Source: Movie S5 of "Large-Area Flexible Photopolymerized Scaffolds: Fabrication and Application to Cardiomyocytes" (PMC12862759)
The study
The authors use ultrashort laser pulses to write thin, free-standing acrylic polymer (IP-Visio) scaffolds in several geometries, some gold-coated to conduct electricity, and test how human heart muscle cells behave on them.

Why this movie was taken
It is part of the live imaging of cells on the scaffolds. Cardiomyocytes were differentiated from human iPSCs (PGP1 donor line) with GFP on one titin allele, so brightness (shown in grey) reports titin, a sarcomere protein. They were seeded on a Matrigel-coated, noncoated (no gold) scaffold with a hexagonal pattern of 50 µm side length. Single panel, live cells, field about 0.8 × 0.8 mm; no electrical stimulation is described. The paper uses frame-to-frame changes in pixel intensity as a relative measure of movement. Scale bar 100 µm. Frame interval is not given; the day after seeding is unsure (the paper shows Day 8 and Day 31).

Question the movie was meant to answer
Do the cells on the scaffold move, and how does any movement compare between different parts of the field?

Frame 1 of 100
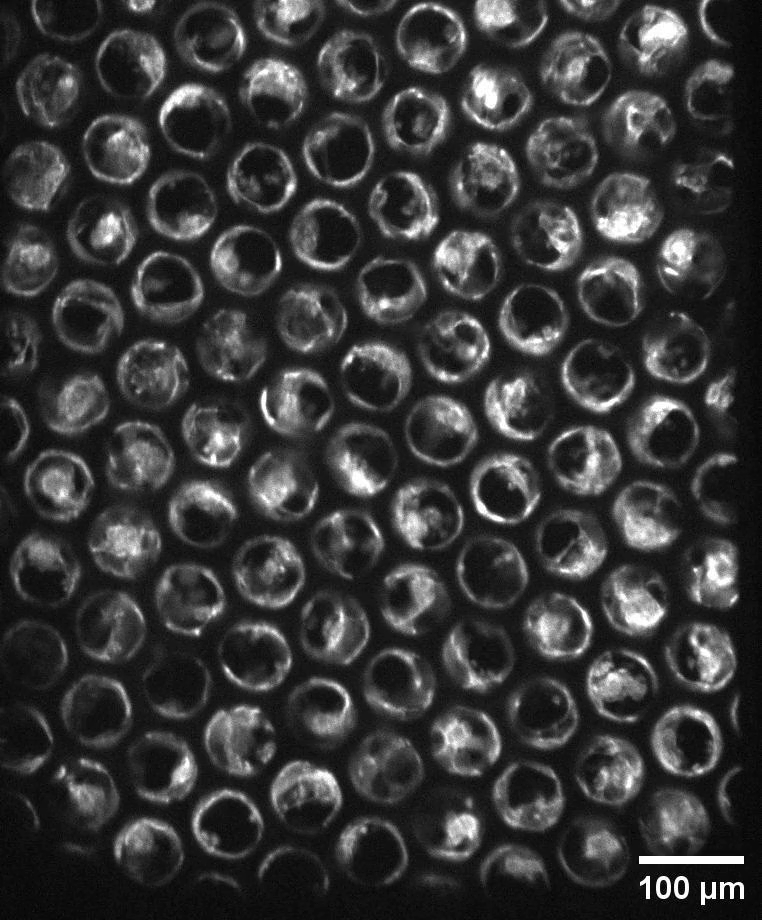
These are human iPSC-derived heart muscle cells held in a flexible polymer honeycomb, and they have settled mainly inside its pores. GFP on one titin allele reports titin, the giant elastic protein that runs from Z-disc to M-band in each half sarcomere. Bright regions are therefore titin-rich muscle cytoplasm, while cells without titin, and the scaffold itself, would stay dark.

In nearly every pore, the cardiomyocytes line the wall as a rim roughly 65–70 µm across. Many form thicker crescents, some stretch a strand across the opening, and others fill it with a dense clump. The rims look rounder than a hexagon, perhaps because tissue under tension cuts across the corners, though the printed pore shape could also contribute. Individual sarcomeres are not resolved, so myofibril alignment cannot be judged.

Such cells commonly beat without stimulation: spontaneous action potentials raise calcium, and myosin then shortens the sarcomeres. Gap junctions can spread the beat between touching cells, but the dark struts show little titin signal linking neighbouring pores. The movie thus tests whether pores move together, independently or not at all, and whether a compliant lattice carries the pull between them. One frame cannot distinguish contracted from relaxed cells, so this is the reference state.

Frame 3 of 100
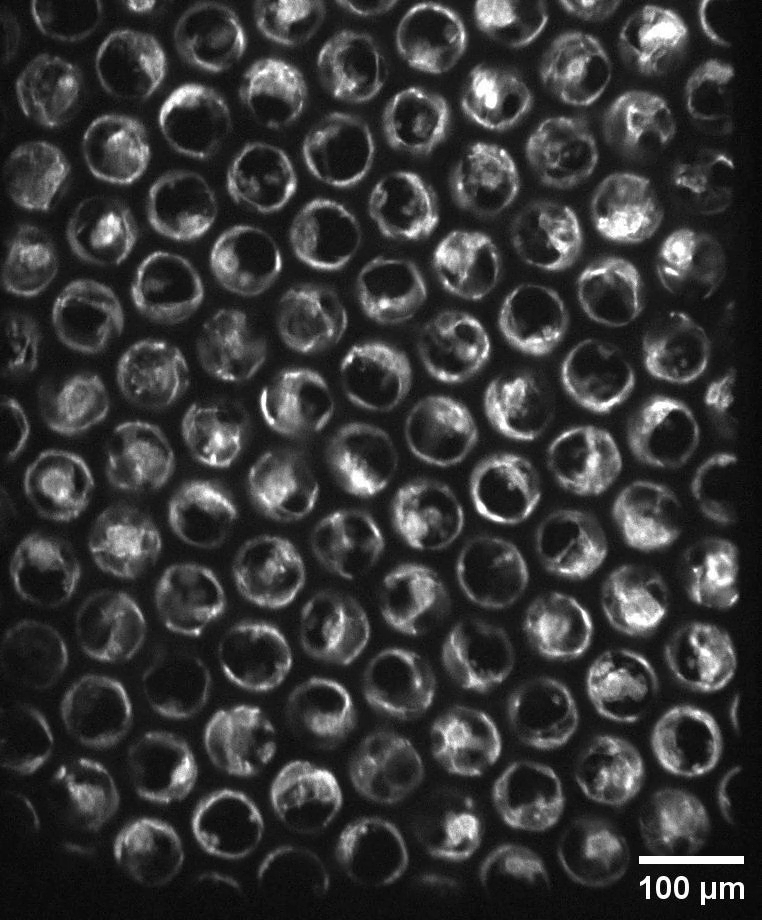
The cardiomyocytes are mechanically quiet over these first frames. Rims, crescents and clumps keep their shape and position across the honeycomb, and any brightness differences are no larger than camera noise. The thin titin-bearing strand that crosses one pore right of centre is a useful gauge, because shortening muscle at either end should shift or bend it, yet it stays put. Neighbouring pores also keep their spacing, so no detectable pull is reaching the lattice.

The likeliest reading is that the cells are between beats, with cytosolic calcium low and few myosin heads pulling on actin, while titin and the pore walls hold the tissue at its resting length. The cells might instead not be beating at all, or shortening too little to see at this magnification. Since the frame interval is unknown, this stillness sets a resting baseline but does not yet separate those possibilities.

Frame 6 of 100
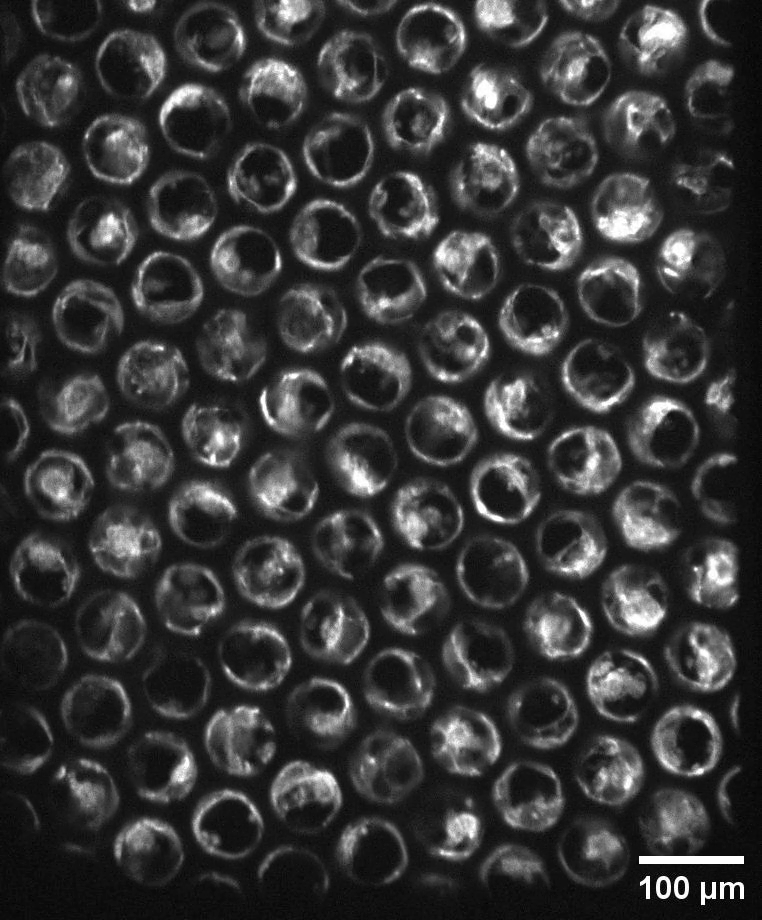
The cardiomyocytes now contract, nearly everywhere at once. Frame 4 is still at rest; by frame 5 titin-rich tissue has moved in nearly every pore, and in frame 6 it is still contracted. Calcium has presumably risen and myosin is shortening the sarcomeres.

The motion is small, which is why it is easy to miss: the tissue of a typical pore shifts by about 0.4 µm as a whole, and most rims draw inward by roughly 1% of their radius. Beside the thin strand right of centre, the attached sheet bunches toward the wall, while the strand itself moves only slightly. Tissue-filled pores at the left margin shift visibly too, as part of the shared beat.

The pores pull in different directions, so this is neither stage drift nor the lattice sliding as one piece. Some tissue may also move through the focal plane. Such tight timing suggests a common electrical trigger, although no voltage or calcium is reported here.

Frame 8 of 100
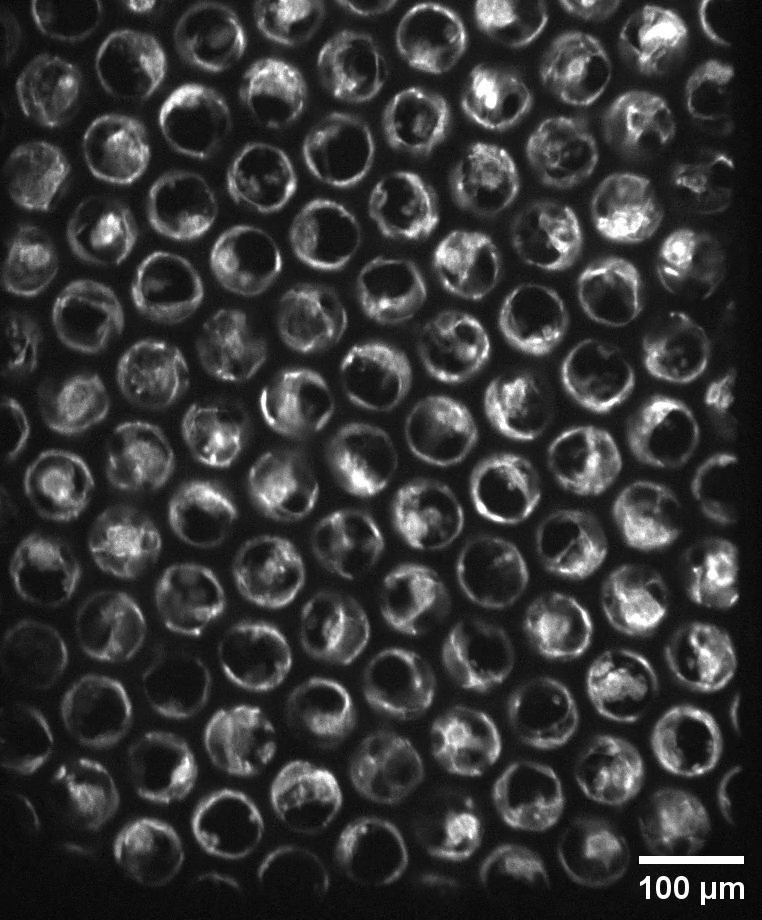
The cardiomyocytes relax. At frame 7 the tissue keeps about a quarter of its contracted displacement, and by frame 8 rims, crescents and clumps are back in their starting positions across the lattice. Presumably calcium has been pumped back into the sarcoplasmic reticulum and out of the cell, so cross-bridges detach; titin, compressed during shortening, and the wall attachments then push and pull the tissue back to length.

In the pores toward the upper left a larger share of the displacement remains at frame 7, about 40%, so these cells seem to relax a little later. By frame 8 they too are at rest.

The complete return shows an elastic cycle without slipping or detachment. It also rules out focus drift or lasting migration as the cause of the preceding change. With an unknown frame interval, the relaxation time can be given only as one to two frames.

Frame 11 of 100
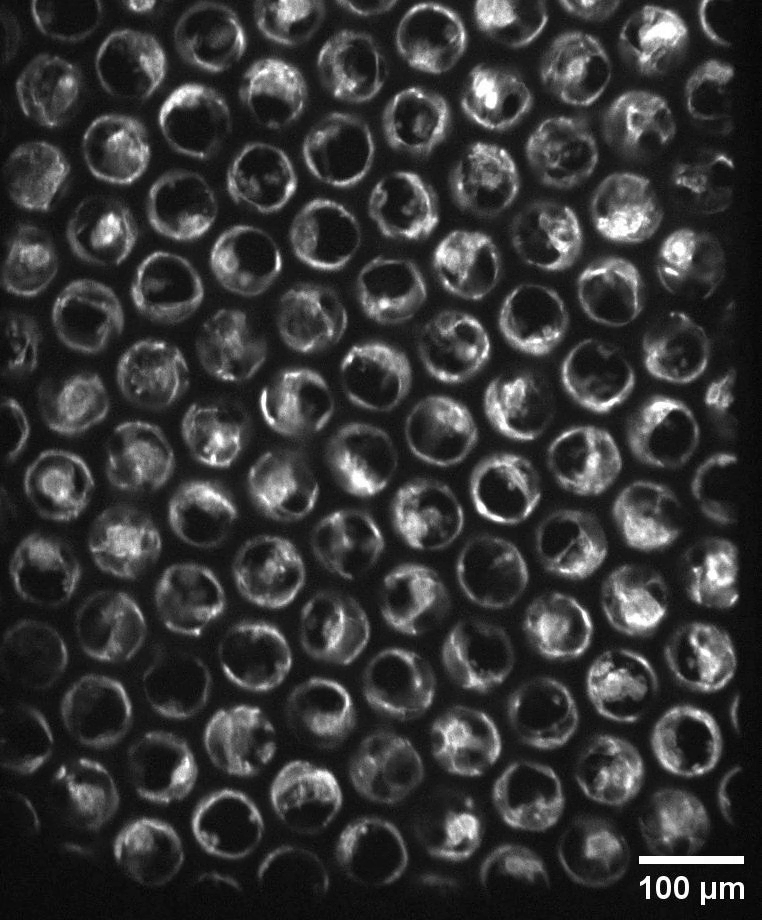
The cardiomyocytes rest between beats. No pore moves above flicker in this interval, and the titin-rich bands and bridges of the lower-central lattice, which shifted by almost 1 µm in the preceding contraction, hold their positions from wall to wall. Cytosolic calcium is presumably low and few cross-bridges are attached.

Rest does not mean that the tissue is slack. The bridges are probably under steady tension, with pull from the cells balanced by their attachment to the Matrigel-coated walls, and each beat adds a brief extra pull.

The pause is shared: no pore fires on its own while its neighbours are quiet. Cell clusters with separate pacemakers would be expected to beat out of step, so this silence supports coupling or a common trigger as much as the contraction did. One beat does not yet show whether the rhythm is regular.

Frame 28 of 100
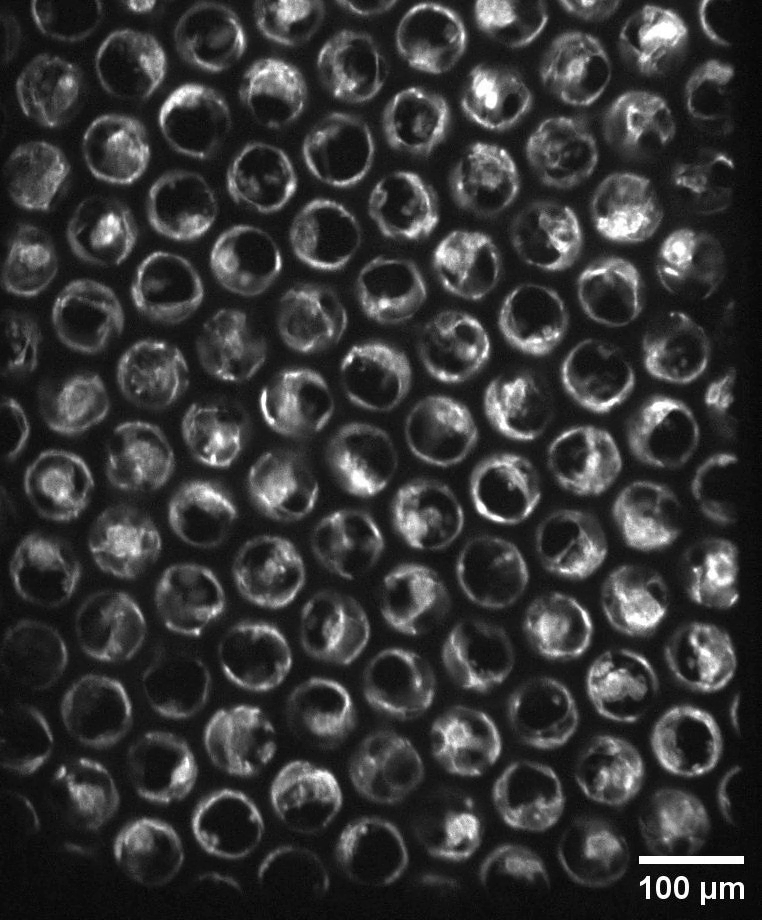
The cardiomyocytes beat twice more in this interval, centred near frames 15 and 25, and are back at rest by frame 28. With the first beat, this gives intervals of 9.6 and 9.8 frames, so the rhythm looks steady. A pacemaker mechanism in these immature cells probably sets it, since no stimulation is described.

The upper-right half shows the mechanics well. In one pore a clump lies beside an oval gap, and shortening of the surrounding tissue narrows that gap from about 320 to 250–260 µm² in each beat before it reopens. Crescents nearby draw inward and their titin-rich bands compact. The changes begin and end together across the field, with no pore visibly skipping a beat.

The tissue returns to the same resting shape, as expected when calcium falls, cross-bridges detach, and titin and the attachments restore length. The steady titin-GFP pattern at rest gives no sign of sarcomere loss or remodelling at this resolution.

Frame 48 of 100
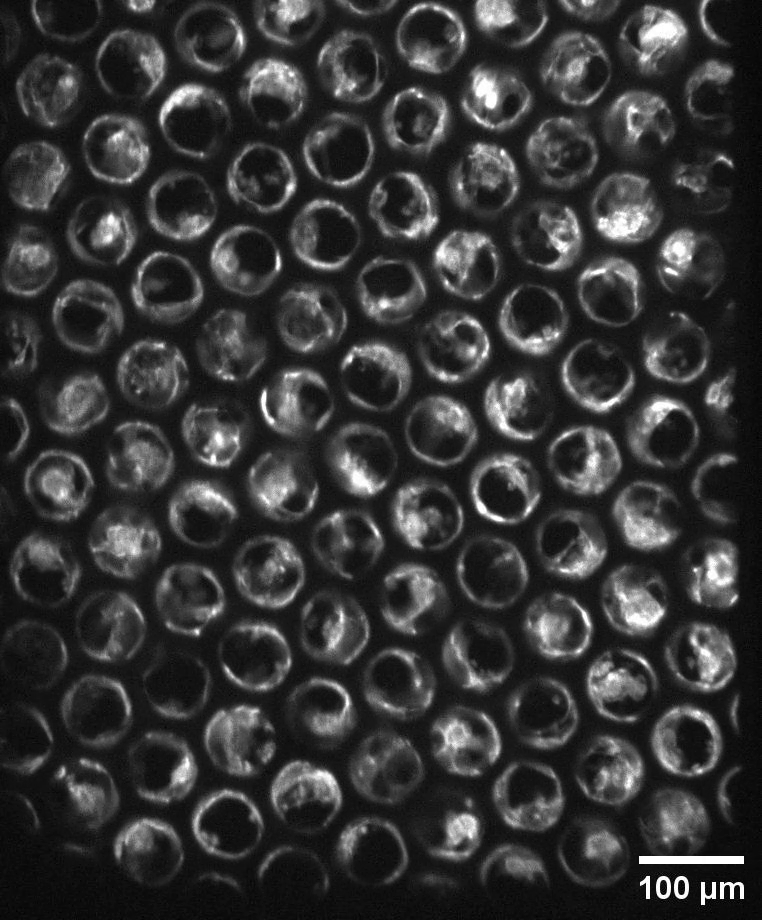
The cardiomyocytes add two more beats, near frames 34–35 and 44, with the same spacing of about 9.7 frames, and frame 48 falls in the rest period that follows. Crescents, clumps and wall-to-wall bridges deform together and then return to their resting outlines. The tissue-filled pores at the upper left margin follow the same rhythm and are at rest in this frame.

The walls probably hold the rims close to isometric. Rim tissue moves by only about 0.5 µm at peak, whereas tissue toward the pore interior moves by about 0.9 µm and in places by 2 µm. The same activation can therefore give little shortening at an anchored edge and more at a free one. In isolated iPSC cardiomyocytes, stiffer substrates likewise reduce whole-cell contraction, while individual sarcomeres keep moving (PMC13574337).

Force itself is not measured, since titin-GFP marks the muscle and not its tension. The unchanged resting pattern shows no detachment or collapse.

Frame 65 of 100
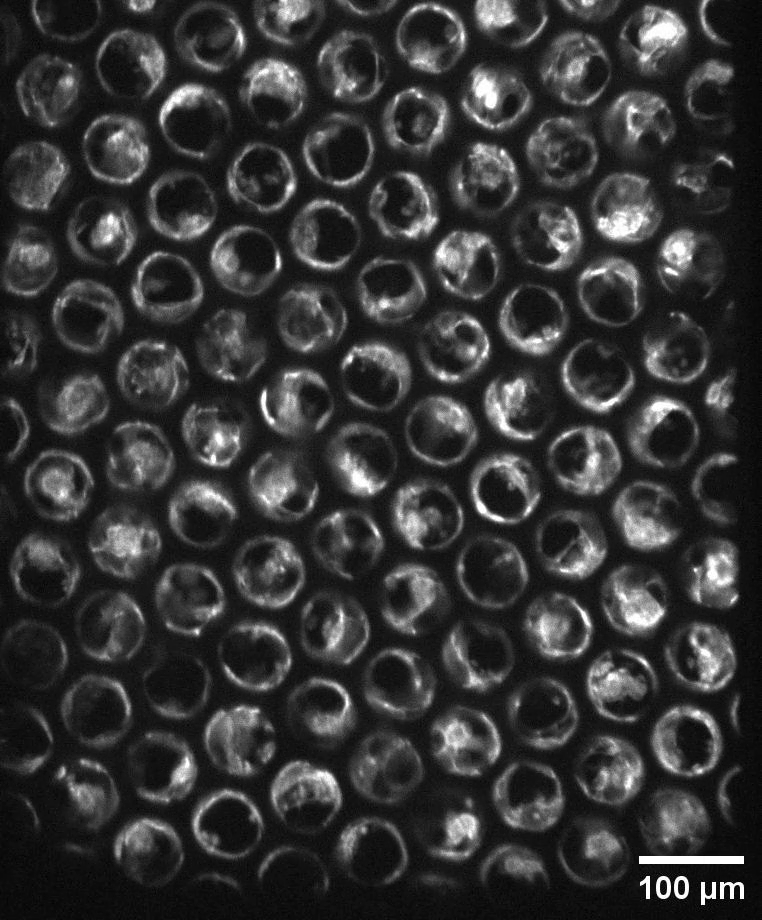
The cardiomyocytes contract again near frames 53–54 and 63–64, and frame 65 catches the last of the second relaxation, with about a fifth of the displacement left. In the upper-right half, the gap beside the clump closes and reopens by the same amount as before, and the crescents and pointed sheet return toward their inner edges. The faint differences here have a clear direction: they are tissue on its way back to rest.

Beat strength is steady as well as timing, as expected if each action potential releases a similar amount of calcium. Most rims shrink by about 1%, but there is no shared displacement of the lattice. The struts are dark, so slight bending of individual walls could go unseen.

Comparing pores by intensity change needs care, because bright, sharply edged tissue changes more for the same displacement. Scaled to each pore's own brightness, the change still differs severalfold between pores, so brightness alone does not explain the uneven movement.

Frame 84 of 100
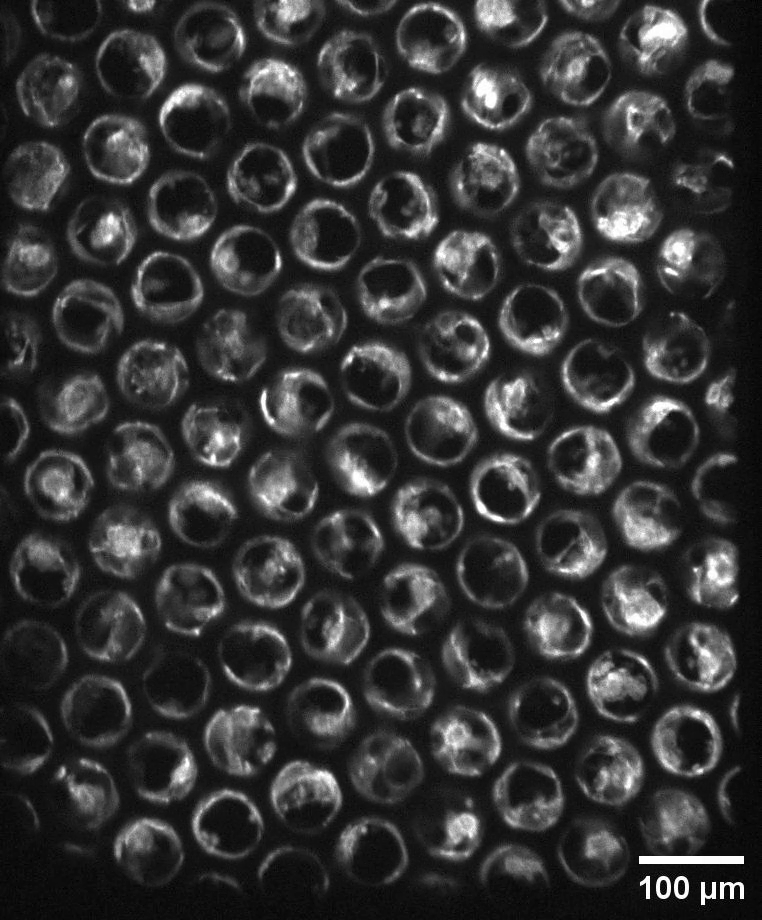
The cardiomyocytes beat near frames 73 and 82–83, and frame 84 shows them partway through relaxation. In the upper-right half, the gap beside the clump is nearly back to full size and the crescents have almost regained their inner edges. Pores toward the upper left lag: they still hold nearly half of their contracted displacement, against about 30% in the field as a whole. The small titin-pattern differences there are unfinished relaxation.

This lag is subtle, and contraction begins almost together in all pores. It could reflect slower calcium removal, different loading by neighbouring tissue, or a slightly later local activation.

The pores keep one rhythm although titin signal is almost absent from the struts between them in this plane. Independent pacemakers would drift apart over this many beats. The cells are therefore probably coupled, perhaps through muscle running over the strut faces above or below the focal plane, or by mechanical pull through the scaffold.

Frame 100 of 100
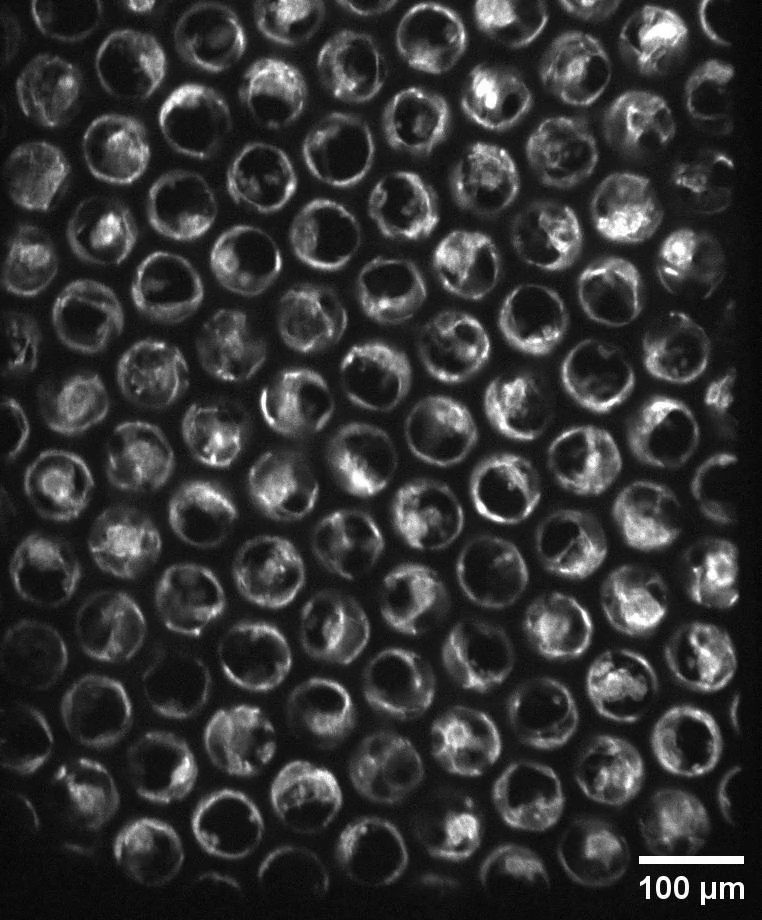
The cardiomyocytes complete one more beat, near frames 92–93, and finish at rest. At the end, the crescents, bridges and wall-to-wall strand occupy the same places as at the start. The upper left margin is also at rest; only a slight uniform fading of titin-GFP, probably photobleaching, separates the last frame from earlier resting frames.

This is the tenth beat of the movie, and the intervals have stayed between 9.5 and 9.8 frames. The pores contract together each time, with no wave that can be followed from one frame to the next. That fits fast electrical spread: at the roughly 5 cm/s reported for stem-cell-derived cardiomyocytes (PMC9031673), excitation would cross this field in about 16 ms.

The movie therefore supports a field-wide, synchronous, spontaneous beat with uneven amplitude from pore to pore. It does not show where the beat starts or whether gap junctions, mechanical pull or both keep the pores in step. Calcium imaging at a known, higher frame rate would help to separate these.

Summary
These cardiomyocytes beat rhythmically and in synchrony across the whole field while their tissue stays anchored in the scaffold pores. Ten contractions are visible, centred near frames 5, 15, 25, 35, 44, 54, 63, 73, 83 and 92. Each lasts about 2.5–3 frames and reverses fully. The interval of 9.7 frames varies by only about 1%, and beat strength is similarly steady. Spontaneous pacemaking presumably raises calcium and myosin shortens the sarcomeres; relaxation follows as calcium is removed and titin and the attachments restore length.

The displacements are small. Most rims draw inward by about 1% of their radius, and interior tissue moves by about 0.9 µm, in places 2 µm. Brief brightening within pores is titin-rich tissue compacting or moving through focus, because titin content cannot rise and fall this fast. Resting shapes end as they began, without visible remodelling or detachment.

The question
The cells do move, and every part of the field with measurable tissue follows the same beat. Contraction begins within about a fifth of a frame across most pores, and no pore keeps its own rhythm. Average movement is similar in all four quarters of the field. Between individual pores it differs about threefold, even after allowing for brightness, and strong and weak pores lie side by side. Frames 1, 3, 11, 28, 48 and 100 fall at rest, 6 in contraction, and 8, 65 and 84 at or near the end of relaxation. Without a frame interval, beat rate is unknown.

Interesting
1. Pores separated by dark struts beat together. In the paper's fixed z-stack of a similar uncoated hexagonal scaffold, titin-bearing cells run across the strut faces just outside the pores, so a continuous electrical path out of this plane is likely. Mechanical coupling could add to it; a probe can pace cardiomyocytes, though this takes minutes to establish (PMC5797104). I am confident of the synchrony, moderately so of the path. A gap-junction blocker or blebbistatin with calcium imaging would separate the two.

2. Interior tissue moves about 1.7 times as far as the rims, in nearly every pore measured. Wall attachment could hold rim cells nearly isometric, or rim muscle could be weaker or aligned differently. I am confident of the difference, less of its cause. Sarcomere imaging at higher magnification, or softer struts, would test it.

3. Pores toward the upper left hold more of their contraction late in relaxation, while onset is nearly simultaneous. Slower calcium removal or different loading could explain this. My confidence is moderate, because the lag is below one frame but recurs from beat to beat. Faster imaging would settle it.

4. The tissue shifts in scattered directions, so the lattice does not translate as a whole. The struts are unlabelled, so local wall bending remains open; labelled struts would show how much work the beat does on the scaffold.

